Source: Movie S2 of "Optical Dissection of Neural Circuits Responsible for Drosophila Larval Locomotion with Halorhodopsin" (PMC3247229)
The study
The authors made Drosophila lines expressing eNpHR-YFP, a light-driven chloride pump intended to silence neurons under yellow light, through the Gal4/UAS system. They use it to study the circuits behind larval peristalsis, the wave of muscle contraction that travels from posterior to anterior segments during crawling.

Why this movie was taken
It belongs to the basic tests of the tool. An intact third-instar larva expressing eNpHR in motor neurons (OK6-Gal4; UAS-eNpHR), fed the cofactor all-trans retinal (normally 10 mM), is free to move on a plate. Yellow light (540–580 nm, normally 20 mW/mm²) is applied to the whole body continuously over several tens of seconds. The view is a single greyscale panel through a stereomicroscope; grey levels show the body, not a reporter of activity. The movie opens with a title card. Capture was at 30 frames per second; playback speed, scale and the exact time of light onset are not stated.

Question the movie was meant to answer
How do the larva's posture and movement behave over time while the yellow light is kept on?

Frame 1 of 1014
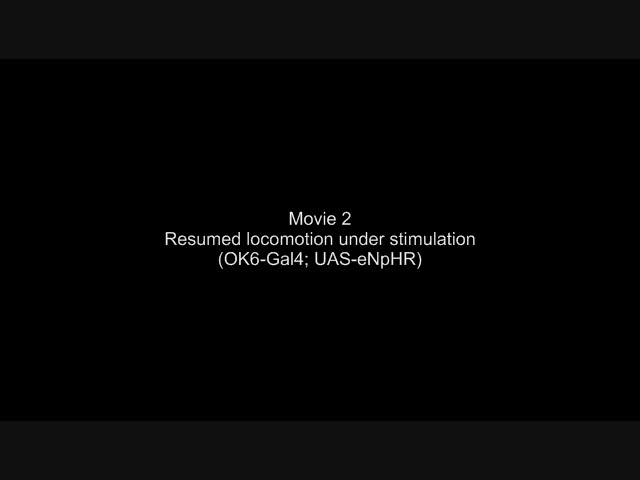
The system is the crawling circuit of a third-instar Drosophila larva. Central pattern-generating interneurons in the ventral nerve cord recruit motor neurons segment by segment, and these release glutamate onto body-wall muscles. Each segment contracts in turn from tail to head, while the muscles work against a fluid-filled body cavity, so every wave carries the animal one step forward.

Here OK6-Gal4 places eNpHR in the motor neurons, the last neural link before muscle. With retinal bound, the pump uses yellow light to drive chloride into the cell, an outward current that should hyperpolarise the neuron and stop it firing. Muscles deprived of drive should relax, so the larva would be expected to go slack and stop. The pump leaves the muscles themselves untouched, and the premotor network is probably not targeted directly, though it would lose normal movement feedback.

The test is whether that block lasts. Under steady light the pump may lose activity, chloride gradients may shift, or motor neurons may meet stronger central drive.

No larva is visible yet, so its state before light cannot be judged. The title card, "Resumed locomotion under stimulation", states the authors' conclusion that crawling returns during illumination; the coming frames must show it.

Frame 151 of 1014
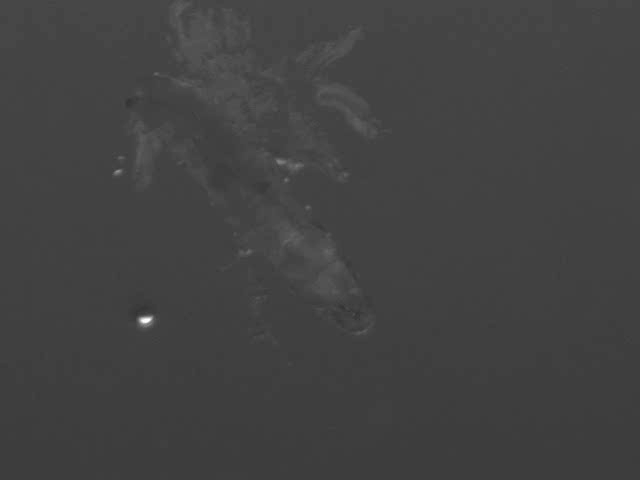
The larva is now on the plate, but this single view gives its posture and not its movement, so I cannot yet say whether the motor neurons are driving crawling waves or being held silent. The body appears as a long, fairly straight form with one rounded end, without an obvious tight curl or whole-body shortening. That posture would suit a crawler caught between contractions, with body-wall tone keeping the cavity fluid under pressure, but it would equally suit an animal already slack.

The yellow light may still be off, since the scene is dim, although light onset is not marked. If so, the chloride pump would be idle and motor neurons should still follow the central rhythm. The patchy shapes beside the body are probably surface traces or residue from video encoding, so I do not read them as limbs, muscle or a contraction wave. Head and tail cannot be assigned confidently either.

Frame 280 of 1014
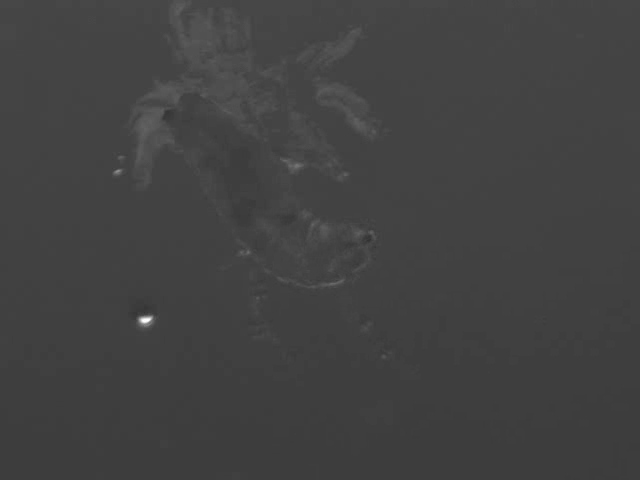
The motor neurons are driving muscle effectively: the larva takes a short step, then probes and turns its front end. The rear is drawn forward early and then stays planted, while the opposite end pushes out, narrows, pulls back and finally swings sharply to one side. This makes the mobile end with the dark tip, probably the mouth hooks, the head, settling the orientation I could not assign earlier; it also shows that the larva was not slack.

The bend has creases on its inner side and a smooth, taut outer edge, which suits stronger contraction on one side of the anterior segments while the other side lengthens. In larvae generally, such head sweeps interrupt forward peristalsis and sample the surroundings before a new heading.

The scene has not brightened, so the pump is probably still idle and this is baseline behaviour. It cannot yet count as resumed locomotion under light.

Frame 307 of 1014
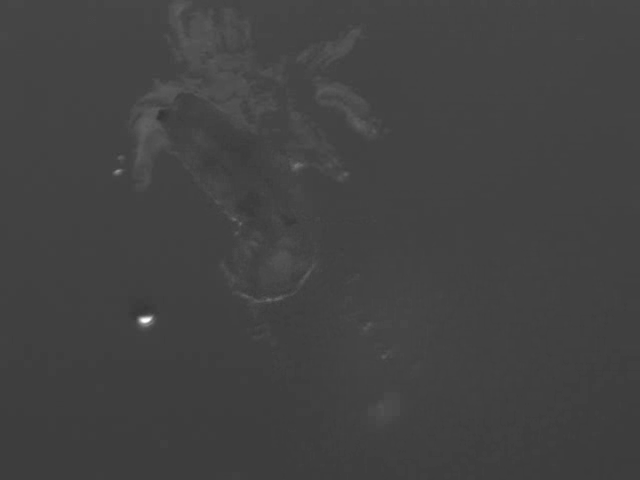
The larva is reversing its head sweep, so its motor neurons are still switching drive between the two sides of the anterior segments. The head unbends quickly in the first half of the interval, and the creases on its former inner side smooth out as those muscles presumably relax. More slowly, the front end then becomes blunt and broad and begins to bulge toward the opposite side, where new folds appear at the base of the bend. The mouth hooks are no longer visible, so the head is probably pulled in or tucked under. The rear stays essentially planted, and I see no clear peristaltic wave.

A faint, diffuse glow spreads over the plate ahead of the larva late in the interval, perhaps the first stray yellow light. If so, little has reached the pump: the anterior reshaping continues and the body has not gone slack. The blunt front could be an early light effect, but ordinary probing explains it as well, because retraction began before the glow.

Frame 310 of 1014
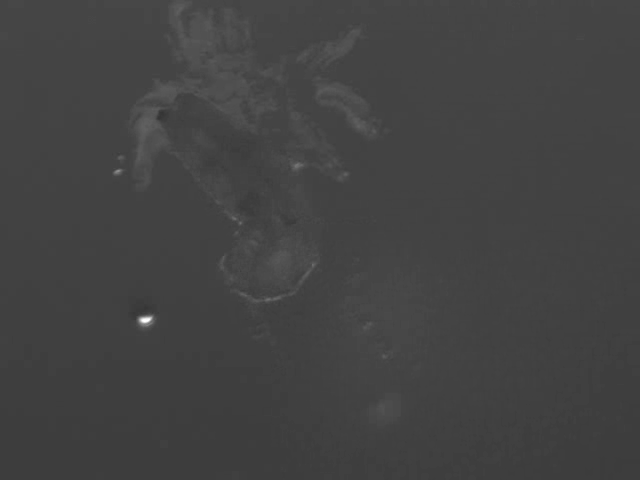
The larva holds its blunt, tucked front end almost unchanged, so its motor neurons show neither a new burst of drive nor a loss of it. The rear and trunk stay where they were, and the folds at the base of the bend persist. The anterior margin looks at most slightly rounder on the side it was bulging toward, too small a change to call a movement.

Three frames are about a tenth of a second at the capture rate. In larvae generally, a full peristaltic wave takes roughly a second, so a pause this short fits a head sweep between phases and does not indicate paralysis. The pump itself can hyperpolarise a neuron within milliseconds, but muscle tension would take longer to fall and slackening longer to show.

The faint glow ahead of the larva strengthens slightly and the trunk brightens by a barely detectable amount, so a little stray light may already reach the pump. The scene is still dim, so full illumination remains undemonstrated and this posture cannot yet be credited to silencing.

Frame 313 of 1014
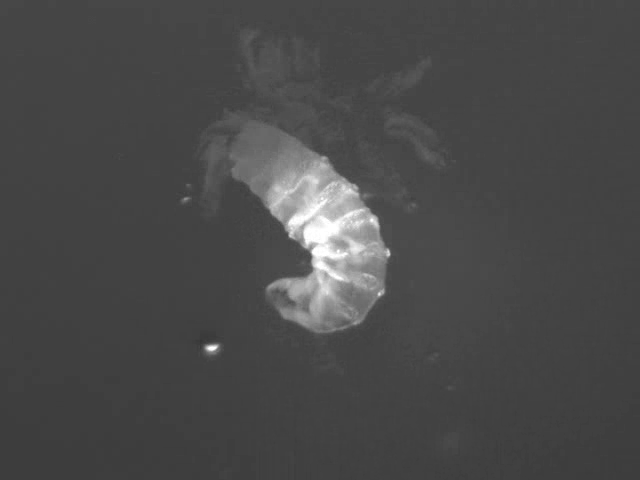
Strong light now reaches the larva, probably the yellow stimulus, so the chloride pump should be starting to hyperpolarise the motor neurons. The cuticle lights up within about one frame, marking likely onset between frames 310 and 311. The larva and the surface marks shift together, so the plate or camera moved and the animal did not crawl.

The larva meets the light in the side-bent posture it brought in: the anterior segments are hooked to one side, with deep folds on the inner side and a stretched outer side, and the trunk is where it was relative to the plate. The head, however, reaches farther than its dim outline did a moment earlier, by close to a tenth of body length. The sweep may have carried on through onset, or the translucent tip may have been hidden in the dim view. Too little time has passed for lost muscle tension to be the likely cause, so neither silencing nor resistance to it is shown yet.

The front and middle are lit more brightly than the rear. That may matter little, because motor neuron cell bodies lie anteriorly in the nerve cord.

The lit view corrects my "tucked under" reading: the head is bent sideways.

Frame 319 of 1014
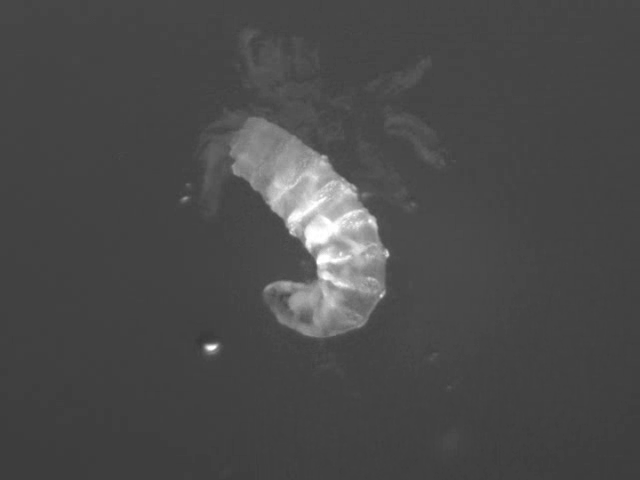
The larva's anterior segments keep easing outward, possibly the first mechanical trace of the motor neurons losing their drive. Over about a fifth of a second, the folds on the inner side of the bend spread slightly apart, and the front margin moves about 2% of body length farther from the planted rear, most of it early. The head becomes marginally fuller and smoother. The shift is small but builds in one direction and is already slowing.

If chloride pumping has stopped motor neuron firing, glutamate release would fall, and the contracted inner-side muscles would lose tension over tens to hundreds of milliseconds. Cavity fluid and elastic cuticle could then open the folds. The head is still strongly hooked, however, so the larva has not gone slack, and the end of an ordinary head sweep would look similar.

The rear segments are lit as well, though still less strongly than the middle, so illumination covers the whole body unevenly. No peristaltic wave or step is visible.

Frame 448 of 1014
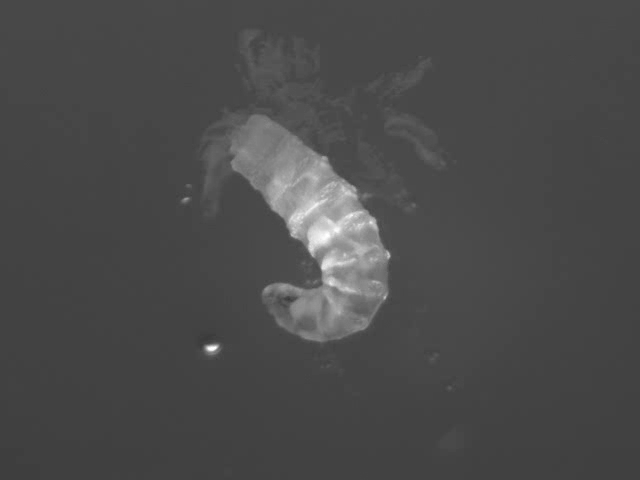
The larva is now effectively immobile under the light, as expected if the chloride pump is holding its motor neurons below firing threshold. Over about four seconds at the capture rate, the front settles slightly farther from the planted rear and the inner folds loosen a little, mostly within the first second. After that, the outline barely changes. Crawling waves in larvae typically take about a second, so several cycles have probably been missed, and neither a wave nor a head sweep is evident. This weakens my earlier alternative that an ordinary sweep was ending.

The head stays hooked, but that need not mean its muscles are still contracting. With muscle drive lost on both sides, nothing would actively straighten the body, and contact with the plate could hold the bend. The slight early lengthening fits falling muscle tone.

A light-evoked freeze could look similar; larvae without retinal would help separate the two. Crawling has not resumed.

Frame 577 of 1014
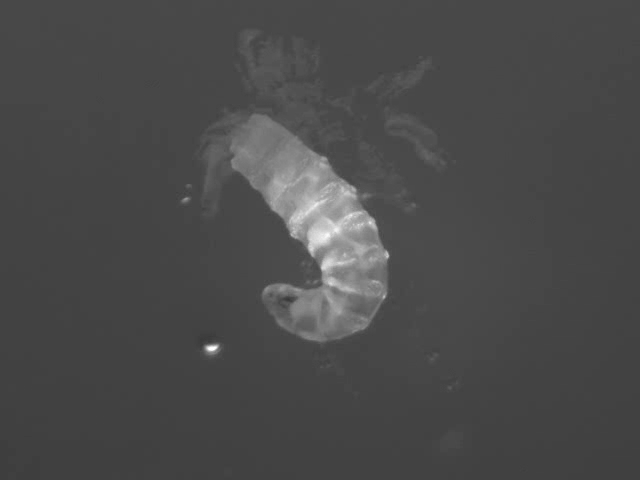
The larva stays paralysed, so the silencing of its motor neurons has probably now held for nearly nine seconds of light at the capture rate. Over this last stretch of about four seconds, the rear stays planted, the head remains hooked, and the inner folds and trunk segments keep their outline. No wave, head sweep or mouth-hook stroke stands out; any shift along the body edge is too slight to count as movement.

The early easing has therefore stopped, which suggests that the body has settled into a passive balance between elastic cuticle, cavity fluid and contact with the plate. The central rhythm may still be running unseen, because a block at the motor neurons would hide it.

The longer stillness makes a brief startle pause less likely, though a prolonged light-evoked freeze remains possible. If the pump is weakening or the chloride gradient is shifting, firing has not yet returned strongly enough to move the body.

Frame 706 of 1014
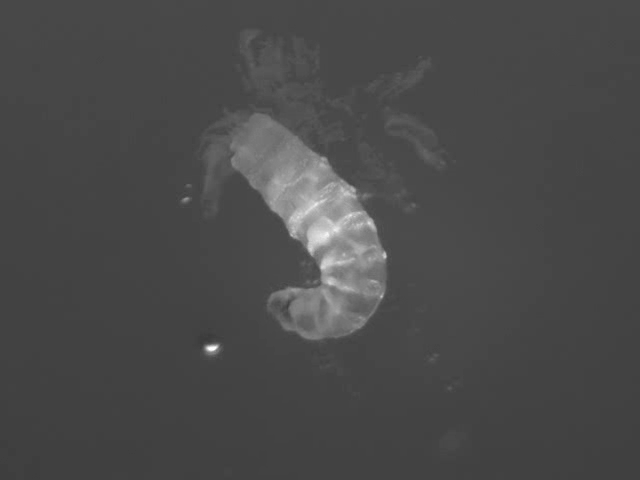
The larva makes its first clear movement under light, so some motor neurons driving the front end are probably firing again. The head holds its shape for most of this interval, then within the last 0.7 seconds its tip pulls back slightly and narrows, the mouth-hook region shifts toward the tip, and a dent forms along the outer edge. The body is still lit, about 13 seconds after onset at the capture rate.

Passive slackening should not suddenly draw in and wrinkle a fluid-filled head, so active contraction is the better reading. The pump may have partly inactivated, as halorhodopsins can under sustained light; chloride loading or stronger central drive could also bring neurons back to threshold. The head may lead because its motor neurons are less completely silenced, but that is a guess.

Recovery is local: the rear stays planted, the trunk folds barely shift, and no peristaltic wave appears. The end of a light-evoked freeze could also look like this.

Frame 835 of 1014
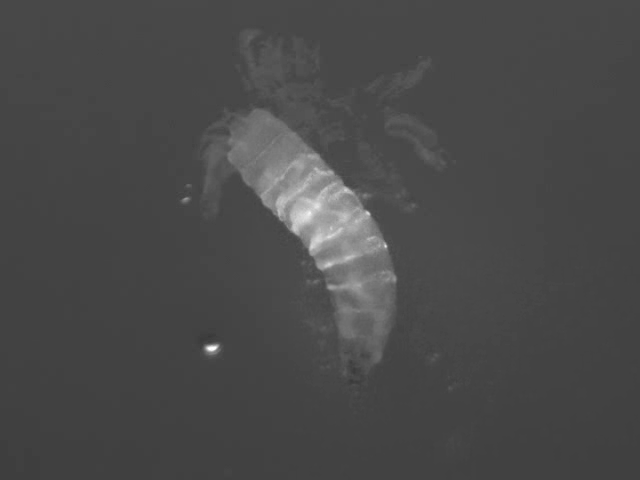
The larva's motor neurons are clearly driving muscle again, about 17 seconds into continued light at the capture rate. The head first pulls in hard and stays tucked for over a second; the bend then opens, fastest midway through the interval, and the mouth hooks reappear as the head reaches forward. This ordered retraction, unbending and extension is difficult to explain by passive slackening, and strengthens my reading that active contraction has returned.

Drive then runs down the trunk. In the last half-second a band of bunched segments appears behind the head, moves through the middle and enters the rear half, while the segments it leaves behind lengthen and smooth out. This head-to-tail order is that of a backward peristaltic wave, so the central rhythm generator can again recruit motor neurons segment by segment. The tail has barely moved, so the wave has not yet produced a step.

Because the body is still lit, silencing has probably weakened during illumination. Posture cannot distinguish pump inactivation, chloride loading and stronger central drive.

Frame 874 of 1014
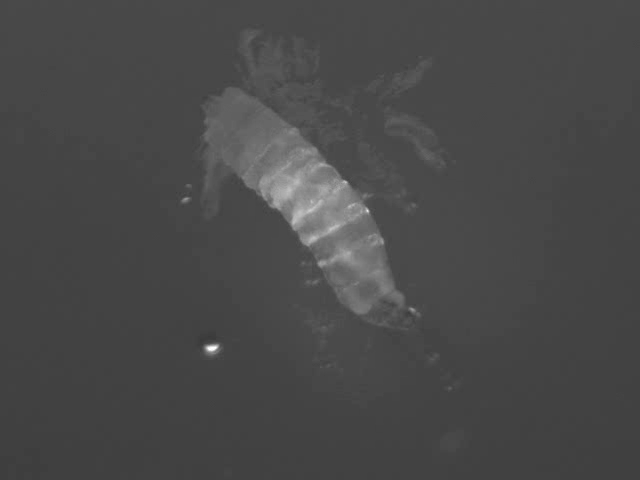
The larva's motor neurons are now carrying a repeating locomotor rhythm, and the body moves tail-first, about 19 seconds into light at the capture rate. Early in the interval the contraction already in the rear half reaches the tail, which slides backward by about 5% of body length: the first completed step under light. The head pulls in sharply during that step. The segments behind the head then bunch, and the bunching travels through the middle trunk into the rear half while the front segments lengthen again and the head re-extends, turned toward the former outer side of the bend.

This is a second backward wave, starting about a second after the first, though its arrival at the tail is not yet seen. A repeated sequence implies that firing has returned across many segments, and that the central rhythm generator remains functional.

Larvae back away from some aversive stimuli, including blue light on the head [PMC7605633], so the strong light may be biasing direction, but that is a guess, since this light is yellow.

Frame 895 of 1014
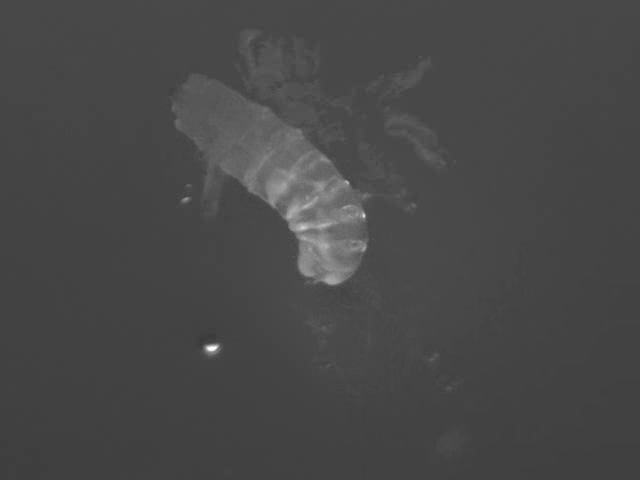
The larva completes its second backward wave, so its motor neurons are now cycling through the whole body nearly 20 seconds into light. The bunching passes from the rear half into the last segments within the first quarter-second. The tail then takes a backward step of about 6% of body length, slightly larger than the first, and the rear segments lengthen as it moves.

The head pulls in sharply during that same tail step, hiding the mouth hooks. The anterior segments then bend toward the former inner side of the bend, with deep folds there and a stretched opposite flank, and no new band of contraction is seen leaving them for the trunk. This suggests stronger motor drive on one side, turning the retreat into a change of heading; whether the head retraction is the start of a third wave cannot be told yet.

Segment-to-segment and left-right control therefore both appear to work. The body has also grown about a quarter dimmer since the waves began, probably because the larva is backing out of the brightest light, so a weaker dose may now help recovery; movement had returned before that. Whether the pump has weakened or is being overcome remains unresolved, and no forward step under light is visible.

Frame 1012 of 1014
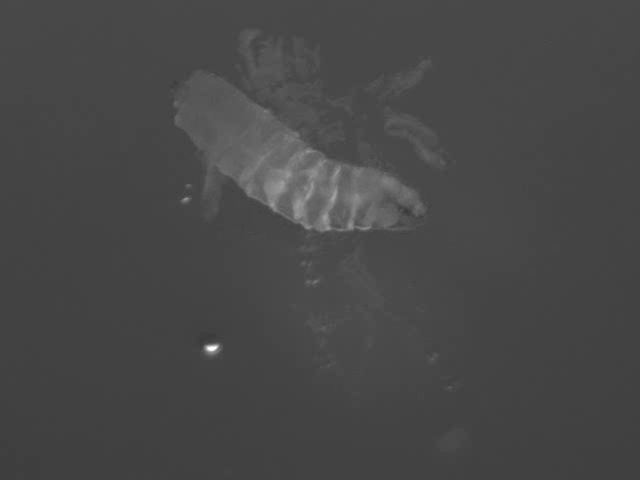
The larva's motor neurons now drive wide head sweeps to both sides, so left-right control of the anterior segments works again about 23 seconds into light at the capture rate. Over roughly the first two seconds the bend tightens slowly while the head pokes out, draws back and extends again, bringing the mouth hooks into view. The front then straightens and pulls in, and within little more than a second it swings to the opposite flank. There it reaches forward, with folds now on the new inner side and the old inner side stretched smooth.

The tail stays planted throughout and no bunching travels to it, so the larva has switched from backward stepping to exploring with its front end. In larvae generally, such sweeps precede a new heading.

The body remains lit, though more dimly than during paralysis, so the paralysis has worn off during illumination. The movie supports resumed movement, with two backward waves and exploratory sweeps, but no forward step under light. It cannot tell whether the pump inactivated, chloride gradients shifted or central drive rose; motor neuron recordings under sustained light would.

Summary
Central pattern-generating interneurons in the larva's nerve cord drive motor neurons segment by segment, and muscle contraction against body fluid moves the animal. Here the motor neurons carry eNpHR, which should hyperpolarise them by pumping chloride in under yellow light. Times assume playback at the 30 frames per second capture rate.

Before the light, the larva stepped, probed and turned its head. Strong light reached it at about 10.4 s (frames 310–311), while the head was bent. The front eased outward slightly, mostly within half a second, and the larva then stayed almost motionless and hooked, as expected if motor neurons had stopped driving muscle. The head first moved again about 13 s after onset. It then retracted, unbent and reached forward, and from about 17 s two contraction waves travelled from head to tail, each moving the tail backward by about 5–6% of body length, the second step ending at about 19.5 s. By 23 s the larva was sweeping its head to the opposite side. Motor output therefore returned while the body was still lit.

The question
Under continuous light, the larva first became immobile in nearly the posture it held at onset, with slight easing, for about 12–13 s (frames 319–706, clearest at 448 and 577). Movement then returned in stages: head retraction (by 706), unbending and extension followed by the start of a backward wave (by 835), two completed backward waves and tail steps (by 895), and a wide head sweep (1012). The movie answers clearly for this animal that immobility is temporary. For locomotion it shows coordinated backward stepping but no forward step under light. For cause it has no neural recording or retinal-free control. The body dims as the larva backs away from 17 s on, so a weaker light dose may have helped the later steps, but the first movements came before that. One larva cannot give a typical recovery time, and light onset is inferred from brightening.

Pump inactivation is the best-supported guess from outside this movie. In mouse neurons, the current of a later version of the pump falls to about a third within 10 s of continuous yellow light, and blue light speeds its recovery [PMC6882325]. In the same study's Movie S3, a larva of this genotype given blue with yellow light lies still in the clips labelled 2 and 5 minutes. Chloride loading or stronger central drive could still contribute.

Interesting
1. Movement returned at the head before the trunk. Anterior motor neurons may be less fully silenced or receive stronger drive. The order is fairly clear, the cause is a guess. Many larvae could be scored by segment, with eNpHR-YFP levels and motor nerve firing compared along the body.

2. Both complete waves travelled backward. The light may have acted as an aversive stimulus, or recovering anterior neurons may have started the waves; in a model of the larval network, driving the most anterior segment is enough to launch a backward wave [PMC3616270]. I am confident of the direction but unsure of the cause. Retinal-free and driver-only larvae, and larvae with impaired light sensing, would separate these.

3. The larva kept its bend during paralysis. Passive cuticle, fluid and plate contact could hold it, or some motor neurons could still have fired and maintained tension. I cannot choose between them. Light could be started in different postures, with muscle potentials recorded and larvae floated off the plate.

